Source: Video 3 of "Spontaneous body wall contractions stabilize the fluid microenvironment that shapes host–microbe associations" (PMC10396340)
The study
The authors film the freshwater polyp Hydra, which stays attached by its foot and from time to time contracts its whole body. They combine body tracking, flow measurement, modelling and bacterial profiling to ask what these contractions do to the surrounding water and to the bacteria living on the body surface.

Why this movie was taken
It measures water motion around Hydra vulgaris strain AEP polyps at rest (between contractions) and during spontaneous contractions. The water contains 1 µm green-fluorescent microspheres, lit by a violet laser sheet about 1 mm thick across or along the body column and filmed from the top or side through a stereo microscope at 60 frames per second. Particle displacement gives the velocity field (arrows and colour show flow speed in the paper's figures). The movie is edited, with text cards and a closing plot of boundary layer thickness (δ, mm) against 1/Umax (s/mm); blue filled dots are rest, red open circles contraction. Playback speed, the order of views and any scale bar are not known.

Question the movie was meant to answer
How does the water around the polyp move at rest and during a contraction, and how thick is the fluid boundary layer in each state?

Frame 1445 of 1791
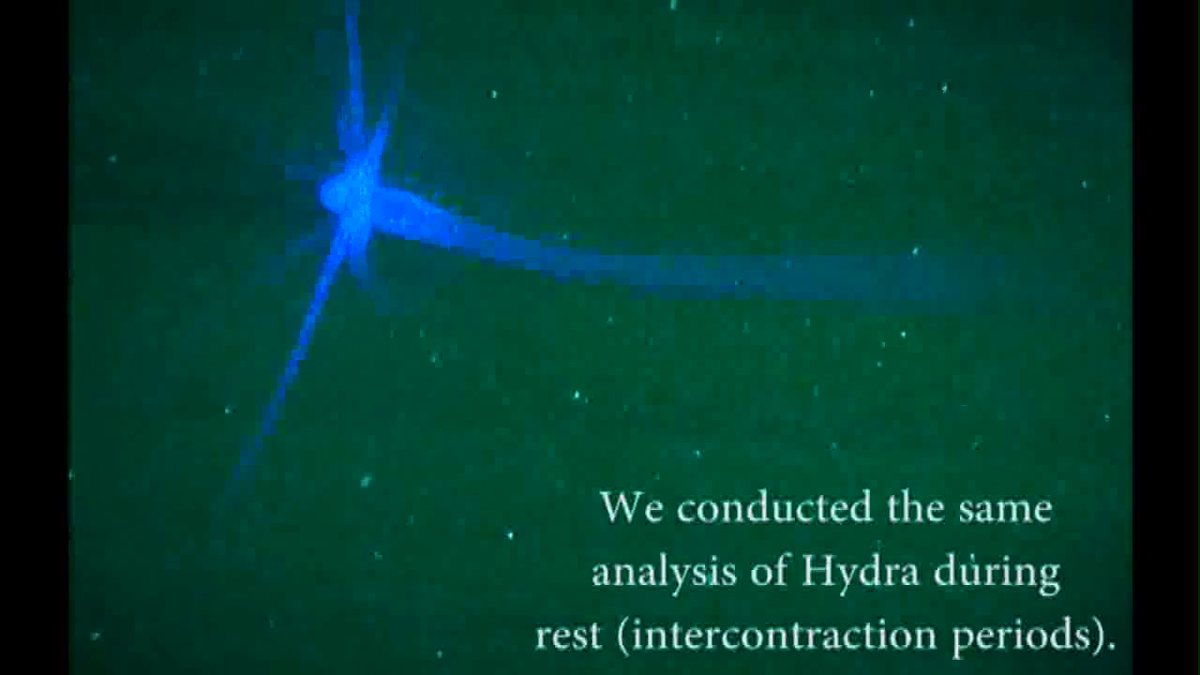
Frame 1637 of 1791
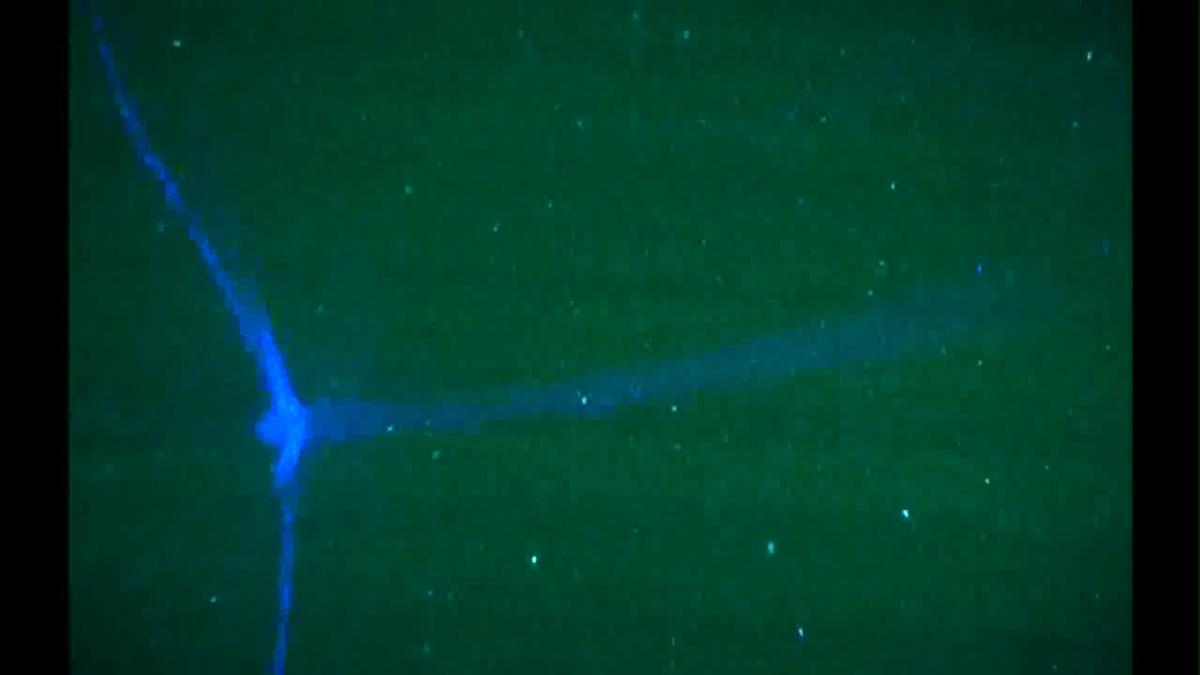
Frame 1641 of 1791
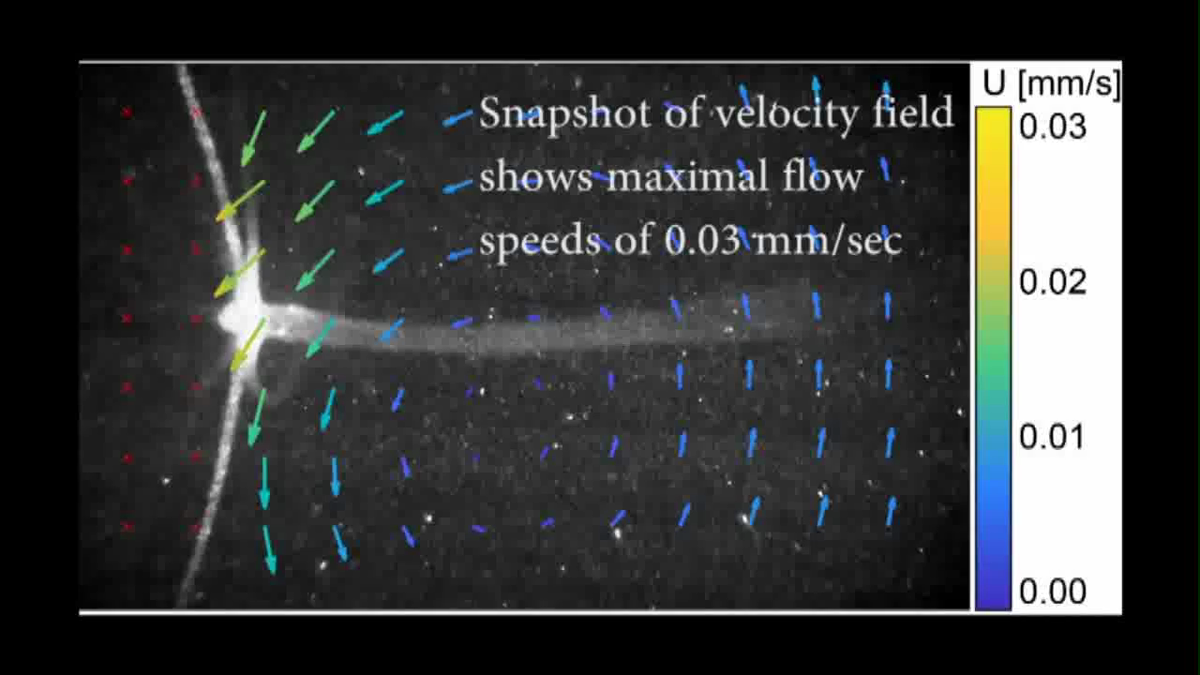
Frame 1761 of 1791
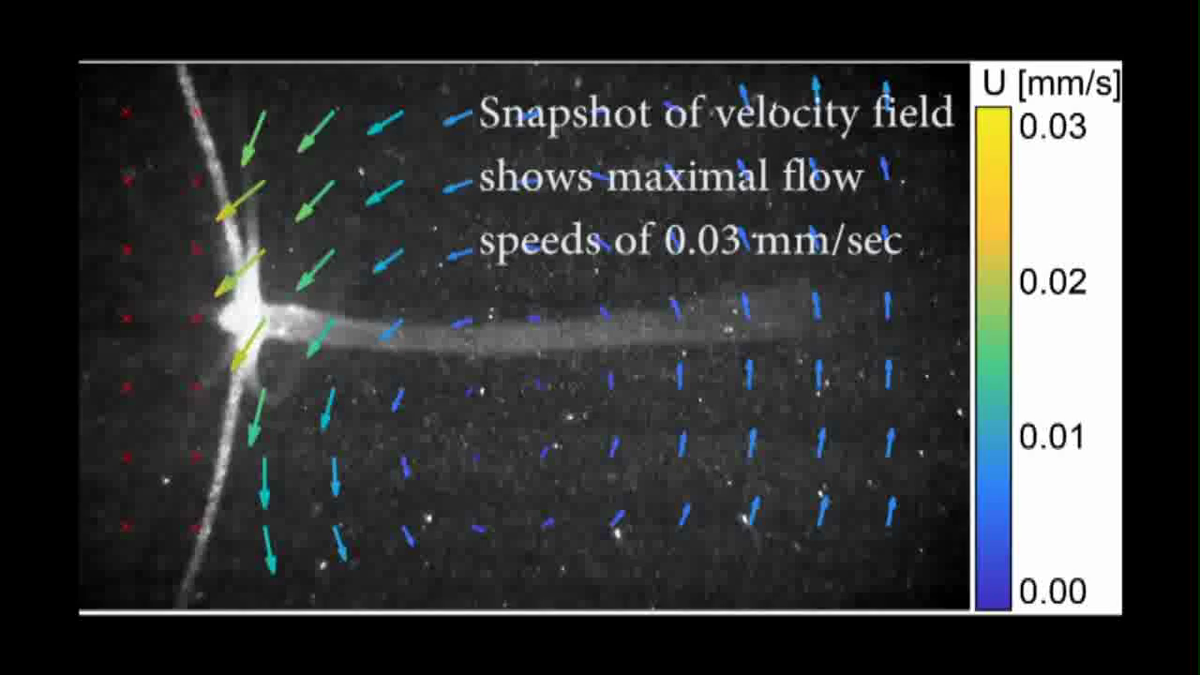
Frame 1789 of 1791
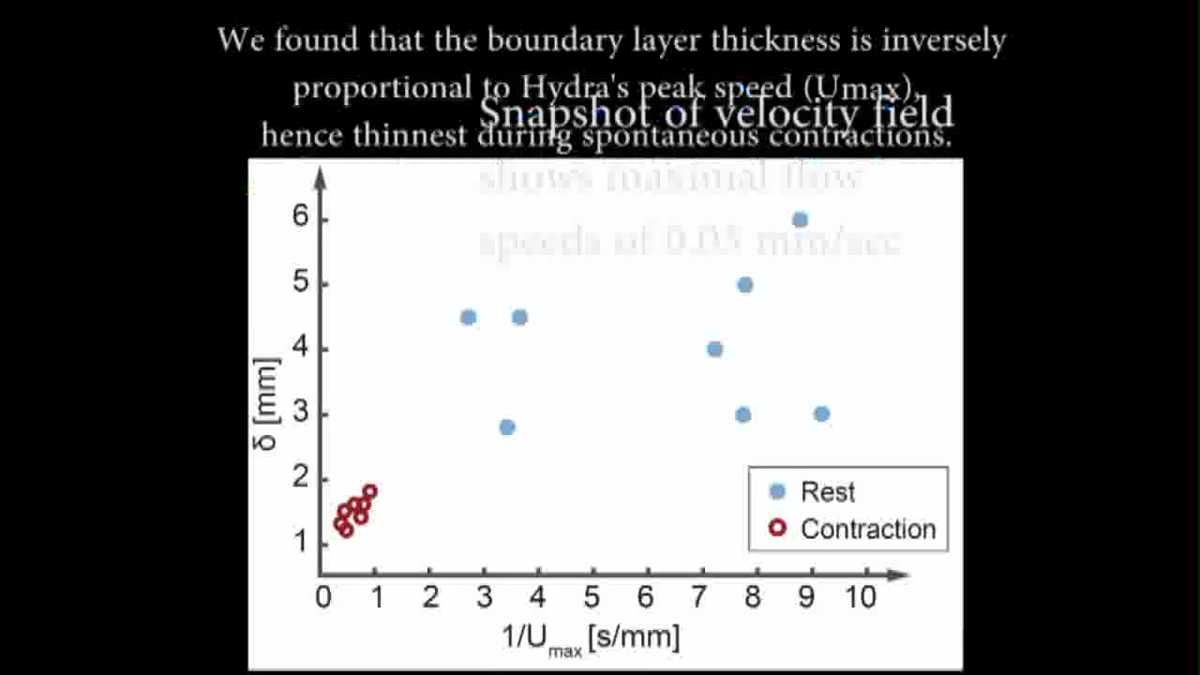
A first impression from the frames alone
Layer thickness follows an inverse square-root of peak speed in contraction and has no clear trend at rest. Seen, read by eye: the contraction points rise from about 1.2 mm at 0.4 s/mm to 1.8 mm at 0.9 s/mm, so δ times the square root of Umax stays near 1.9. Strict inverse proportionality would need δ to more than double. The resting points scatter around the same square-root curve, between about half and one and a half times it. Established: viscosity spreads motion as the square root of time. Inference: if every contraction moves the surface a similar distance, its duration scales as 1/Umax and this law follows. δ would then be set by stroke time, not by a steady stream.

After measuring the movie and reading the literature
Hydra plot shows weak, not inverse, layer trend
All seven plotted Hydra contractions have a thinner layer of dragged water than all eight resting measurements, but within either group the points are too few and scattered to show which law links thickness to speed, beyond ruling out simple inverse proportion.

The test that would decide this finding, layer thickness against the duration and distance of each stroke, could not be run: no per-event values were found, the two other movies opened have no velocity field, and my own particle tracking failed.

What is seen: all seven contraction points lie below all eight resting points. The water that moves with the polyp is thinner during a contraction. The question is whether the plot holds a finer law.

I digitised the movie's points and checked the contraction points against Figure 2H. The seven contractions give an exponent of 0.29, with a 95% interval of -0.04 to 0.62. The first reader is right that strict inverse proportion, which the movie's text claims, fails. The square root is allowed but not shown: δ√Umax runs from 1.63 to 2.26, hardly steadier than δ itself, and weaker powers fit better. Putting the error in Umax instead gives 0.58. The eight resting points give 0.04 (-0.52 to 0.60); a constant describes them better than the square-root curve. The overall correlation joins two clusters.

Measurement limits what can be read. On the one velocity map shown, eight neighbouring directions from the authors' start point give 1.5 to 1.9 mm, although my colour inversion is coarse and reads 1.78 mm where the authors' curve crosses at 1.35 mm. Their movie profile levels at 0.1 to 0.23 mm/s, comparable with the 10% cutoff. A floor of 0.10 to 0.15 mm/s creates an exponent of 0.12 to 0.17 with an unchanged layer, but a floor of 0.05 creates only 0.03, and the averaged profiles in Figure 2G and supplement 5 fall lower, to about 5%. So this artefact can explain part of the trend, not all.

The cause is untested. A suddenly started wall drags about 1.0 to 1.8 mm of water in 0.2 to 0.6 s, but a smooth stroke of the published average length gives about 1 mm, and steady flow around a sphere of 0.2 to 0.3 mm radius gives 1.3 to 2.0 mm. Size cannot decide.

The paper plots the points and reports the inverse correlation, crediting inertia; I found no fit. That the duration of a brief stroke sets the layer is stated for copepod nauplii and in plate theory. What is left as new is a small correction: in these 7 and 8 points thickness is not inversely proportional to peak speed within either state. The stroke-time law remains a hypothesis for the raw flow data.

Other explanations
Probabilities overlap; they are judgements.

1. Square-root law from equal stroke distances, duration going as 1/Umax (about 15%). Untested. For: 0.5 lies inside the contraction interval; reverse regression gives 0.58; pooled interval reaches 0.52; a suddenly started flat wall gives about 1.0 to 1.8 mm after 0.2 to 0.6 s. Against: 0.5 is not preferred; a smooth stroke with the published mean half-width (about 0.32 s, read by eye) gives about 1 mm, and 1.2 to 1.8 mm would need half-widths of 0.5 to 1.2 s; Figure 2C's quartile envelopes do not look longer when slower (weak, not single events). The rest points show no such slope.

2. Strict inverse proportion, as the movie text says (under 3%). Upper limits 0.62 (n=7) and 0.60 (n=8) exclude it.

3. Steady creeping flow set by body size, δ independent of speed (about 15%). For: a sphere of 0.2 to 0.3 mm radius gives 1.3 to 2.0 mm; 0 is just inside the t-interval. Against: the weak positive trend, the bootstrap, and the clear difference between states, which then needs different moving parts or geometry.

4. Inertial thinning at higher Reynolds number, the authors' explanation (about 5% as sole cause). A steady laminar layer also gives roughly δ ~ Umax^-0.5 (established), so this plot cannot separate it from rival 1.

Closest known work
Nearest: PMC10396340 (source, opened): same points, same inverse correlation and two states. Left as new: only the re-fit, which excludes strict proportionality within each state and finds no rest trend.

Nearest for the mechanism: PMC3483301 (opened), copepod nauplii lunging at prey: the layer grows diffusively and is set by νT at jump end (exponent printed as -1/2, evidently meaning +1/2). Same idea that a brief stroke's duration sets the layer; differs in animal and size, and the passages read do not test δ against peak speed. Applying it to Hydra would be new but is unproven here.

PMC7021710 (opened): theory of suddenly started and oscillating plates, growth time h²/ν, δ=√(2ν/ω). Same physics, no Hydra.

PMC7345500 (abstract only): δ=(ν/πf)^1/2 in acoustic streaming. PMC12377810 (search result only): incoming flow at pulsating corals. Five searches showed no Hydra paper with such a fit.

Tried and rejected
Following δ through one contraction by cross-correlation of the raw top view failed: most windows returned zero displacement, probably a stationary compression pattern, including windows beside the fast-moving head. The blank counts for nothing. Automatic head tracking jumped between body parts. Stroke duration came only from the averaged Figure 2C; playback rate is unknown. Videos 4 and 5 (bacteria on the surface) were not opened because, by title, they hold no flow measurement.

